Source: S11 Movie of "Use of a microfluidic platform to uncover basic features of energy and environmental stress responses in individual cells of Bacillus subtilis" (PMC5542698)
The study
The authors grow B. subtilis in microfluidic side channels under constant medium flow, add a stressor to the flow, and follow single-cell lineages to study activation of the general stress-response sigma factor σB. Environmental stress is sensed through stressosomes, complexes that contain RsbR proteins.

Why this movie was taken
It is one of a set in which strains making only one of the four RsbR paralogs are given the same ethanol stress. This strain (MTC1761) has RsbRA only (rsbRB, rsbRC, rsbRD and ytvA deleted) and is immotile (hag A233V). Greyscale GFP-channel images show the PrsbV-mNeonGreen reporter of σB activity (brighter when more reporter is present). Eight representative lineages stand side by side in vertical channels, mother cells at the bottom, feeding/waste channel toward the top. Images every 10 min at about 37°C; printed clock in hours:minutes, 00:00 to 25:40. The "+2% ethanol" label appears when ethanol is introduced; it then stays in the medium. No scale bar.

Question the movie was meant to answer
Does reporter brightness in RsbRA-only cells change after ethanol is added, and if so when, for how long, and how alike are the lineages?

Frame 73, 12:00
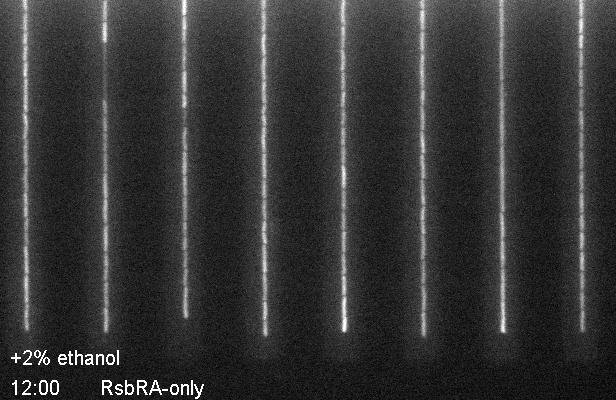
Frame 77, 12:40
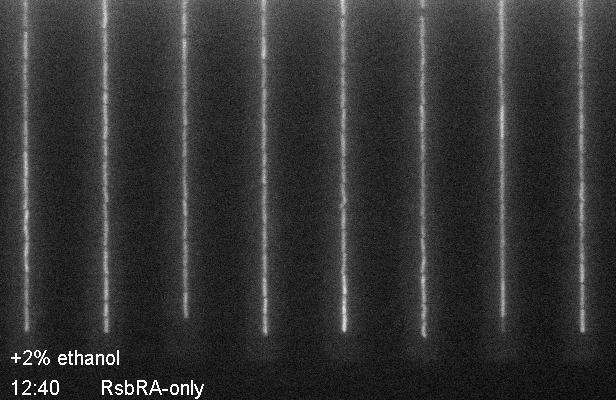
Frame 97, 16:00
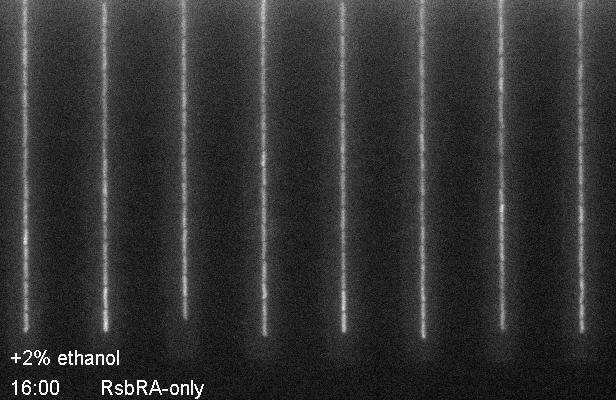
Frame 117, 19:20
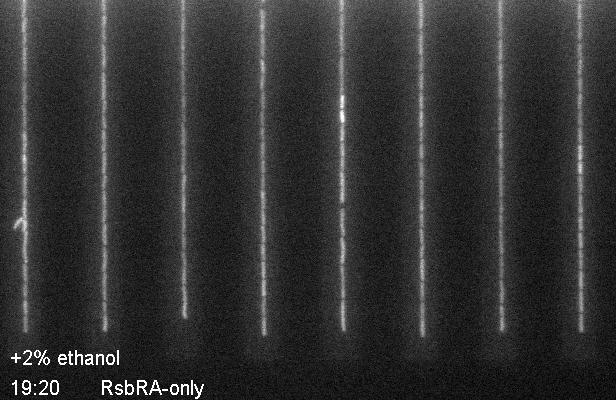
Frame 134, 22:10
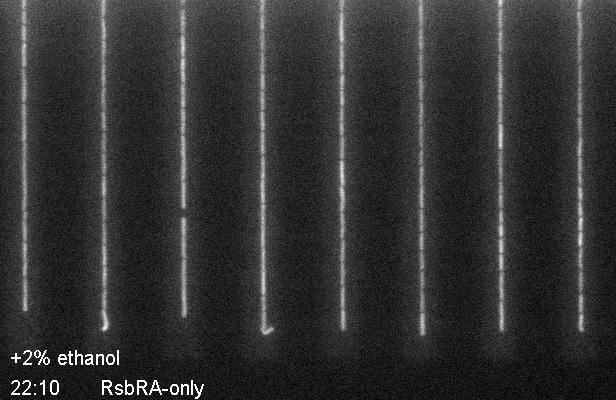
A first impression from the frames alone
Reporter settles above its pre-stress level, possibly without stressosome signalling. Seen: after the transient, files stay brighter than before ethanol at comparable focus (about one and a half times by the earlier notes) for more than 12 hours. From the earlier notes on a companion movie, cells lacking RsbU also reach a lasting 40-50% elevation without an early peak. Inference: the early pulse and late plateau may have different origins, the plateau coming from slower dilution, the RsbP branch, a changed RsbV-RsbW balance, or a general ethanol effect on expression. It matters because the plateau could be mistaken for incomplete adaptation of RsbRA.

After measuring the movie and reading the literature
Stressed bacteria stay brighter, partly from slower growth
After the first burst of response to 2% ethanol, all eight filmed lineages of bacteria with only the RsbRA sensor stayed about 1.4 to 1.7 times brighter than before for over 12 hours; slower growth, which dilutes the glowing reporter less, is enough to account for the similar rise in four lineages lacking RsbU, but whether it explains all of the RsbRA-only rise is not settled.

All eight filmed lineages that carry only the RsbRA sensor flash in ethanol, fade, and stay brighter than before until the movie ends. The late level is 1.66 times the earlier one with a narrow measure and 1.39-1.48 with a wider one; matching frames for sharpness gives 1.61. The observation holds. What causes it is less secure.

The decisive tests could not be run: the movies lack the constitutive red channel, strains were filmed separately, and no rsbP, rsbPU or sigB strain was filmed in ethanol. What I could test is growth, because the brightness pattern moves out of each channel as cells elongate. A stable protein becomes more concentrated when cells grow more slowly, as known in B. subtilis (PMC5524720).

In cells without RsbU, which the stressosome needs to reach sigma B, doubling slows from about 23 to 31 min and predicts a 1.35-fold rise; 1.46 is seen in four lineages. Across two brightness measures, three channel regions and two baselines the remainder is 0.93-1.13. Dilution is therefore enough to within about 10%, although one setting leaves a small excess in four of four. RsbRA-only cells in 1% ethanol behave alike (0.89-1.12). RsbRD-only cells do not: 1.47-1.75 remains.

For RsbRA-only cells at 2%, the result depends on the baseline. Against the frames just before ethanol 1.37 remains (8 of 8 lineages), or 1.21 with the wide measure; against the first frames 1.16 (7 of 8), or 0.96 (3 of 8). Growth was already slowing before ethanol in this movie without matching brightness, and a fake switch there gives 0.80-0.89 rather than 1. I favour some continued RsbU-dependent output, since the remainder exceeds delta-rsbU under the same later baseline and the plotted plateau rises with dose, but only at 0.55.

So the reader's idea is partly supported: a lasting rise can occur without RsbU, and slower dilution, one of the causes listed, suffices there. That the RsbRA plateau is wholly of this kind is not shown.

The paper plots both elevations (Figs 3D, 4C, 5C, S3, S4, S10) but describes the RsbRA-only response at 2% as transient and the delta-rsbU response as minimal. A follow-up states that wild-type cells do not quite return to baseline (PMC9765535). What is left is a caution about dilution in one control movie, hence the low score.

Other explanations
1. RsbRA-only plateau wholly without stressosome signalling (the reader's suggestion, mainly through slower dilution). For: delta-rsbU also rises and stays up (S3 and S10 Figs); early-baseline wide measure leaves 0.96, 3 of 8 above 1. Against: 8 of 8 above 1 with the later baseline by both full-region measures, above delta-rsbU; dose dependence. Likelihood 0.3.
2. RsbP branch or changed RsbV-RsbW balance as main cause of the delta-rsbU rise. For: RsbP is present. Against: residual 0.93-1.13 leaves little. Not testable: delta-rsbPU is plotted only without ethanol. Likelihood 0.1.
3. General ethanol effect on synthesis or fluorophore maturation. For: cannot be separated from dilution without the red channel, and slower growth may lower synthesis so that a compensating effect is hidden. Against: no direct evidence. Likelihood as main cause 0.15.
4. Focus artefact. Against: width-matched frames still give 1.61 (RsbRA-only) and 1.37 (delta-rsbU). Likelihood 0.03.
5. Slow drift in the device. For: growth slowed before ethanol in the RsbRA-only movie and wild-type brightness climbed before ethanol (0.79 to 1.07; also S3 Fig). Against: delta-rsbU and RsbRA-only 1% are flat before and step up after the label; DMSO does not rise. Likelihood as main cause 0.07; as a contributor in the main movie, likely.
6. Regulation of the rsbV promoter apart from RsbU (PMC2862951). Untested here.

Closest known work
Nearest: PMC9765535 (opened, passages), same laboratory and reporter. It states that ethanol- and NaCl-challenged wild-type cells show 'a weak but prolonged response after the initial response peak, not quite returning to the prestress baseline'. Same phenomenon; differs in strain, and no growth correction or rsbU comparison was found in the passages. Its figures were not viewed.
PMC5524720 (opened, passages): slower growth raises stable fluorescent protein concentration in B. subtilis through less dilution, partly compensated by synthesis. Same mechanism, no ethanol.
PMC10431680 (opened, passages): model with a single pulse followed by persistent elevated sigma-B activity.
PMC10900884 (opened, passages): fitness of these strains; no plateau analysis in the passages.
PMC2862951 (opened, passages): upstream region, CcpA and TnrA affect rsbV promoter induction by ethanol.
Left as new: only the elongation measurement showing that dilution is enough for the plotted delta-rsbU rise.

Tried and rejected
Rejected as causes: focus (width-matched frames), saturation and duplicate frames, background rise (it fell slightly).
Withdrawn: my first report gave 1.34-1.37 as a firm residual for RsbRA-only 2% and called the intervals against delta-rsbU decisive. Using frames 1-27 as baseline, or a wider brightness window, lowers it to 1.16 or 0.96.
Also: first growth pass used wrong channel-bottom positions in some lanes, redone. The injected stretch is an easy control, since it copies the same frame with noise. Growth was not measured in the DMSO movie. delta-rsbU frame 150 is defocused; growth windows stop at 148. RsbRA-only 4% was not opened as a movie, only as plots.

